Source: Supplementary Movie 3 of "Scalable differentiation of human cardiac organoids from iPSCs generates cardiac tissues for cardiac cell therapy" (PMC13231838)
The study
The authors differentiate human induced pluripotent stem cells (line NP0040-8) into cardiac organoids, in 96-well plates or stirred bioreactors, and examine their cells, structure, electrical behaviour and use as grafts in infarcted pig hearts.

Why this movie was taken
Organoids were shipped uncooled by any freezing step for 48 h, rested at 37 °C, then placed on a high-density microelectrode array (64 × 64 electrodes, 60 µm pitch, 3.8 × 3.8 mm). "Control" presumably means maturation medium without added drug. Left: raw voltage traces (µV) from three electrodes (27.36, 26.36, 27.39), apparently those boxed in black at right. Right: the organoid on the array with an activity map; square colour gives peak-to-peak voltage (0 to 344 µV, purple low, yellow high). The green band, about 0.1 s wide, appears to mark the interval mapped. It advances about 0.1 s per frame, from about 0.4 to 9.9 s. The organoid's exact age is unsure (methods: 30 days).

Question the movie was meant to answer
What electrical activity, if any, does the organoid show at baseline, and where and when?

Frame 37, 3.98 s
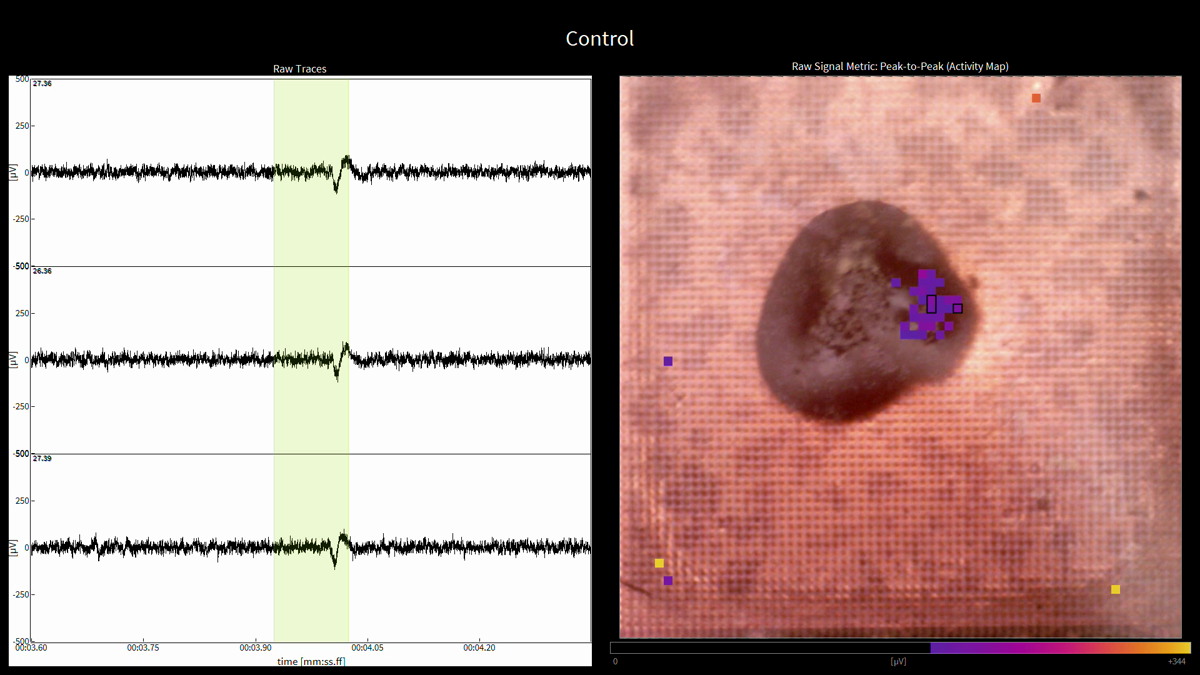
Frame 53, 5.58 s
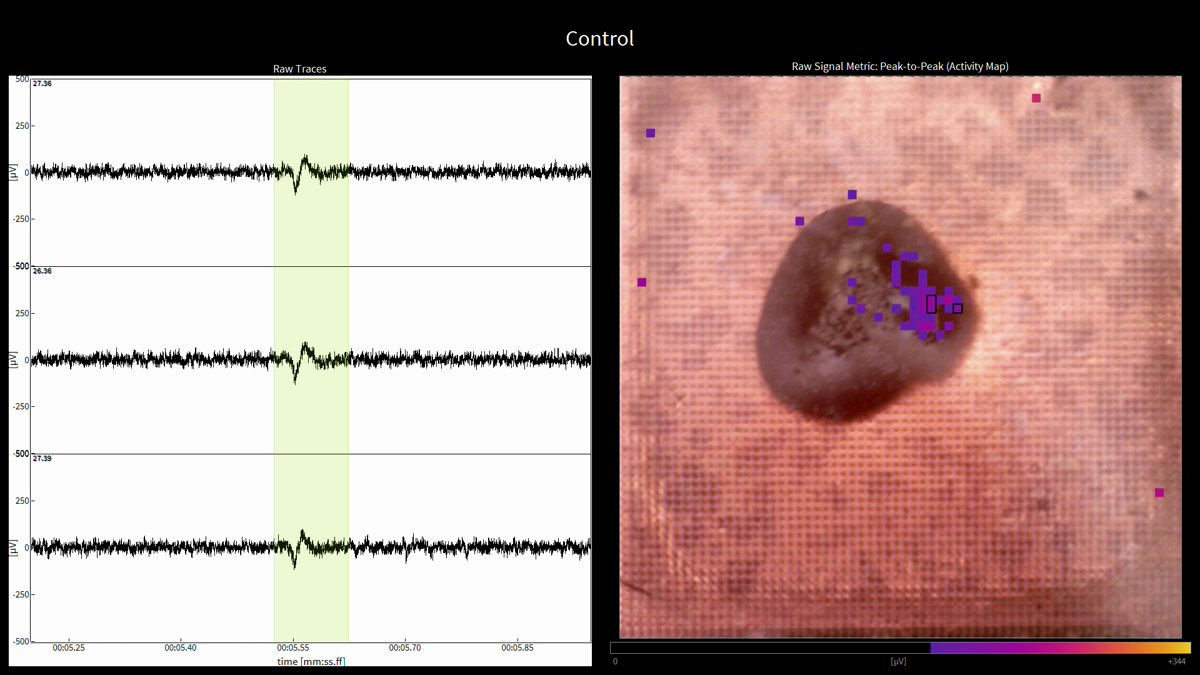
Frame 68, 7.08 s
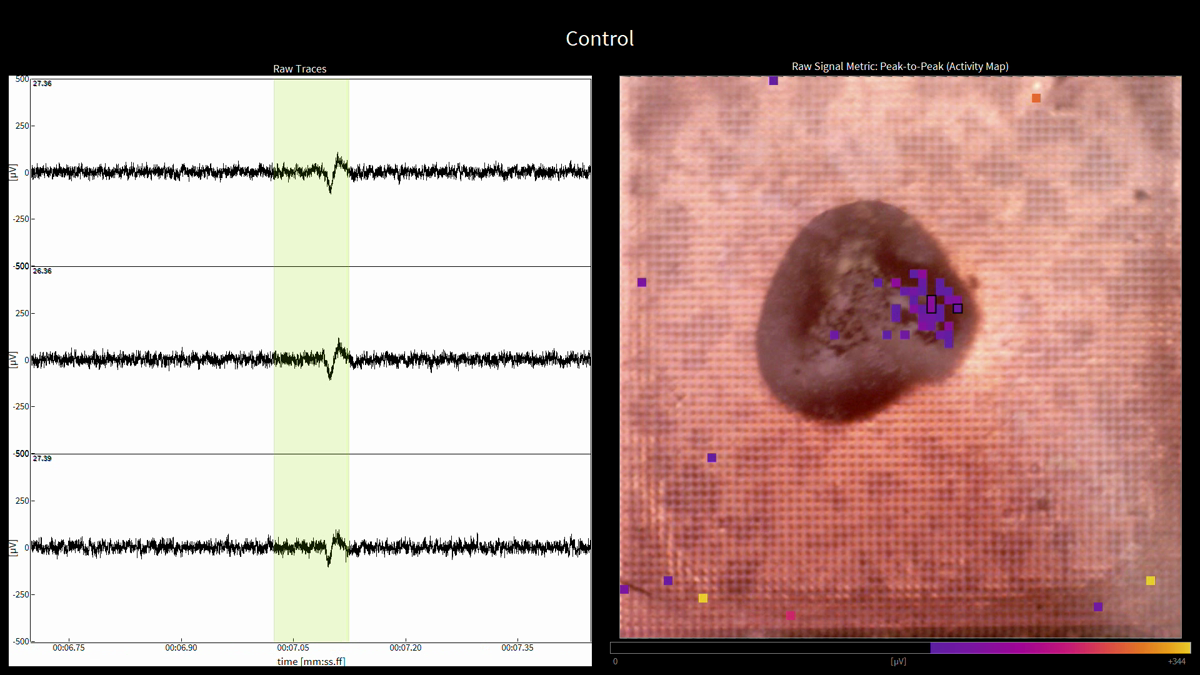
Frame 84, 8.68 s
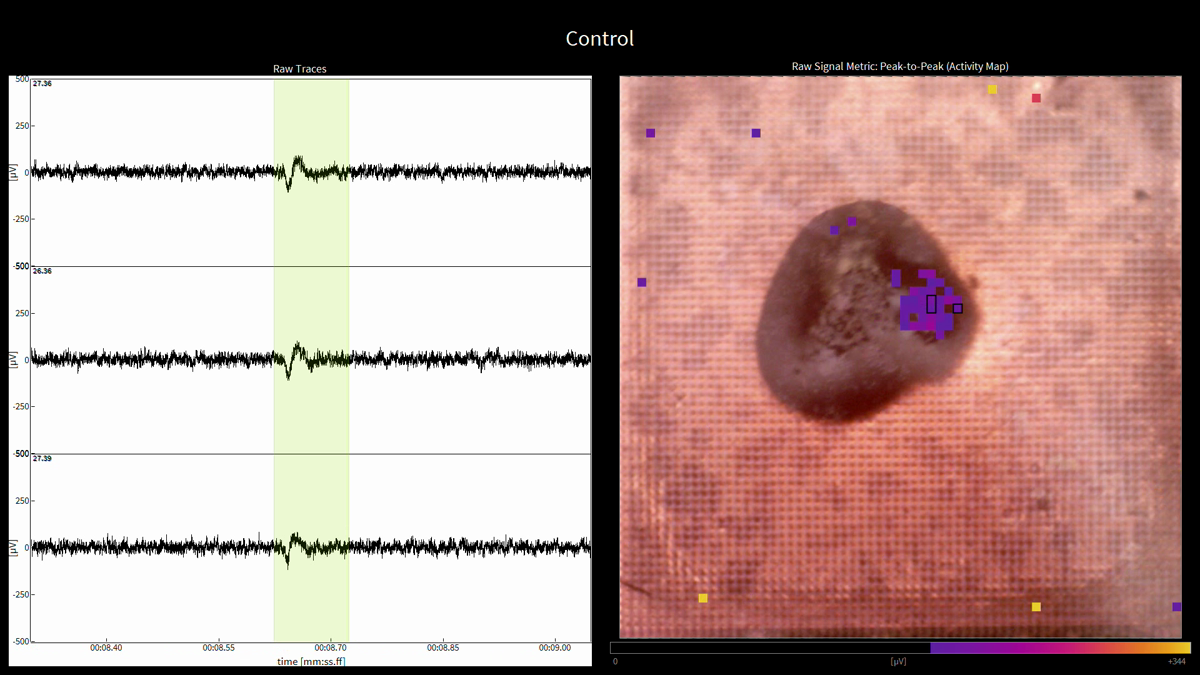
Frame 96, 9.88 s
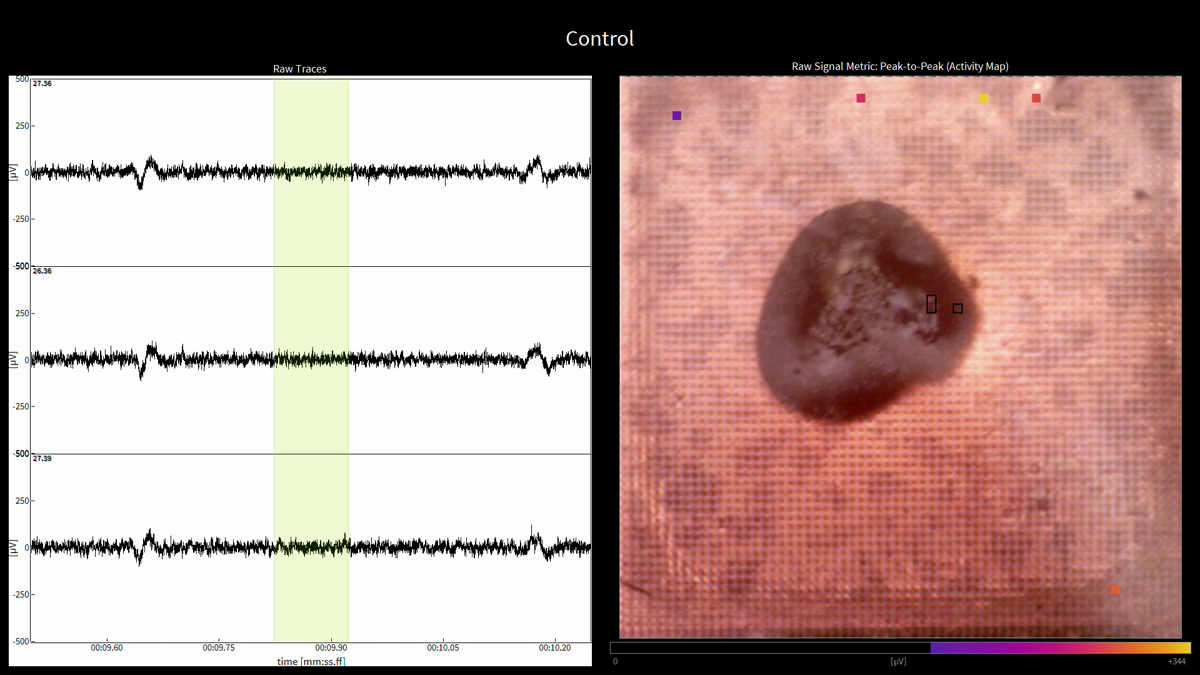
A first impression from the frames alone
A very regular rhythm breaks abruptly: one early beat with a different active area, then a beat of different shape. Seen: 17 intervals last 0.515 to 0.517 s, then the beat near 9.65 s comes about 30 ms early. In the kymograph that last beat loses the lower part of the flank core seen at ordinary beats. The next beat, near 10.16 s at the end of the last frame's traces, has a shrunken first dip and a late dip at all three sites. The map window opens about 20 ms before the 9.65 s dip at the traced sites, so simple splitting of the beat should not erase the core; the 8.13 s beat sat much closer to its window edge and kept its core. Inference: the leading pacemaker cells may have moved, or the wave may have taken another route through partly refractory tissue. Another possibility is that the lost core sites fired before the window opened, which would itself mean a changed activation order. A small contact shift from contraction remains possible.

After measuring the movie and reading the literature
Heart organoid's steady beat breaks and changes shape
In one recording of one lab-grown human heart organoid, after 18 almost clock-regular beats one beat came about 27 milliseconds early with a different map of active sites, and the next beat had a different electrical shape, perhaps because the beat began to start from another place.

This is one event in one organoid, and the test that would settle its cause, activation times for the last two beats, cannot be run on the movie.

The break itself is seen. The organoid beats about 116 times a minute, with 17 intervals averaging 515.6 ms and an SD of 1.6 ms. Beat 19, at 9.644 s, comes 27 ms early at 3 of 3 sites. Beat 20, at the end of the last frame, has a first dip less than half the usual size and a larger late dip at 3 of 3 sites. Eleven earlier beats drawn near the same plot edge look normal.

The map of beat 19 also differs. Five neighbouring core sites, lit in almost every ordinary beat, are dark. The ridge towards the top margin makes up 0.49 of the lit ridge-plus-core sites, against at most 0.25 in the other 18 beats. This part is weaker than the timing. I chose the zone after looking, the map shows only sites above about 190 uV, and beat 12, in an equally noisy frame, is nearly as unusual in number of extra sites and overall likelihood. What beat 12 does not do is lose its core.

The second Movie 3 file is the same recording, slowed, and ends before the break. It shows the ordinary route: flank first, ridge about 13 ms later, top margin about 24 ms later.

My best guess, about 50%, is that the leading pacemaker site shifted or met a competitor. The early beat, the lack of a compensatory pause and the shrunken first dip on the normally leading flank fit this; one organoid study links a sharp first dip to sites near the origin. Against it, flank traces keep normal shape and order in the early beat, the top margin gains little, the first small dip of beat 20 is about on time, and distal sites also dip first in ordinary beats. One early firing from the same focus with altered spread is the main rival. Refractory tissue is an unlikely reason: action potentials last about 260 ms at day 27. A contact shift cannot be excluded, though no baseline step is seen.

The paper does not report the event. Its rhythm and propagation panels use another organoid, and reversed propagation is described only after KCl. Translocations with a one-beat transitional state are documented in 2D cultures. What may be new is one unproven instance in a 3D organoid. Raw per-electrode timing for beats 18 to 25 would decide it.

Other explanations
(1) Same focus, one early firing, then altered spread or local block; about 30%. For: normal flank shape and order at beat 19, and an on-time first dip at beat 20. Against: action potentials in these organoids last about 260 ms at day 27 (APD90, Figure 4), so a 489 ms interval should meet little refractory tissue (inference), and beat 20, at a normal interval, is the odder one.
(2) Contact or tissue shift, with or without a chance early beat; about 15%. For: the 3D electrodes depend on capillary pull-down for penetration; beat 20 is the last beat shown. Against: it would not by itself advance timing; no baseline or noise step from 8.7 to 10.2 s. Impedance is not available, and the photograph is static, so movement cannot be tested.
(3) Threshold or noise, for the map part only. For: lit sites lie barely above 190 uV, frame 94 is in a noisier every-fourth-frame series, and beat 12 in that series is nearly as unusual overall. Against: beat 12 kept 34 core sites, and beat 19's high ridge share holds at thresholds 195 and 201 uV. It cannot explain the timing or beat 20. Roughly 5% that it explains the whole map change with the other parts unrelated.
(4) Lost sites fired before the window: weak. Beats with the dip 1 and 4 ms into the window kept their core, and frame 93 shows no burst.

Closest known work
Nearest: PMC8920264 (opened), pacemaker translocations in 2D stem-cell-derived cardiomyocytes on MEAs. Same: abrupt beat-to-beat change with a one-beat transitional state in which two regions lead together. Different: monolayers, full activation maps, many events, and settling seen afterwards. Left as new: only a possible instance in a 3D organoid, n=1 and unproven.
PMC9135279 (opened): software detecting such translocations. PMC4452796 (opened): changing activation sites in rat monolayers. PMC11838751 (opened): organoid activation maps and waveform polarity near the origin; no spontaneous shift in the passages read. PMC13588049 (opened): organoid MEA, irregular rhythm after E-4031. PMC12900431 (abstract only): phase resetting in hiPSC-cardiomyocyte spheroids. PMC7770336 (abstract only): leading-site shifts in mammalian hearts.

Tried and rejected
Plot-edge distortion of beat 20: rejected, eleven earlier beats near the edge are normal. Splice or axis jump: rejected, every frame shift is 75 px with correlation at least 0.91. Changed order of the three traced sites at beat 19: not found, lags within about 1 ms. Zone search for the map gain: came out weak, beat 19 excess 9 sites and beat 12 excess 8, so I dropped the claim that the number of gained sites alone is exceptional and kept the ridge share. The small Poisson p-values for the ridge are not relied on, because the zone was chosen after looking. A bump near 9.70 s is within the range of ordinary noise maxima or close to it. The companion movie ends before the break. One script failed for memory and was rerun.

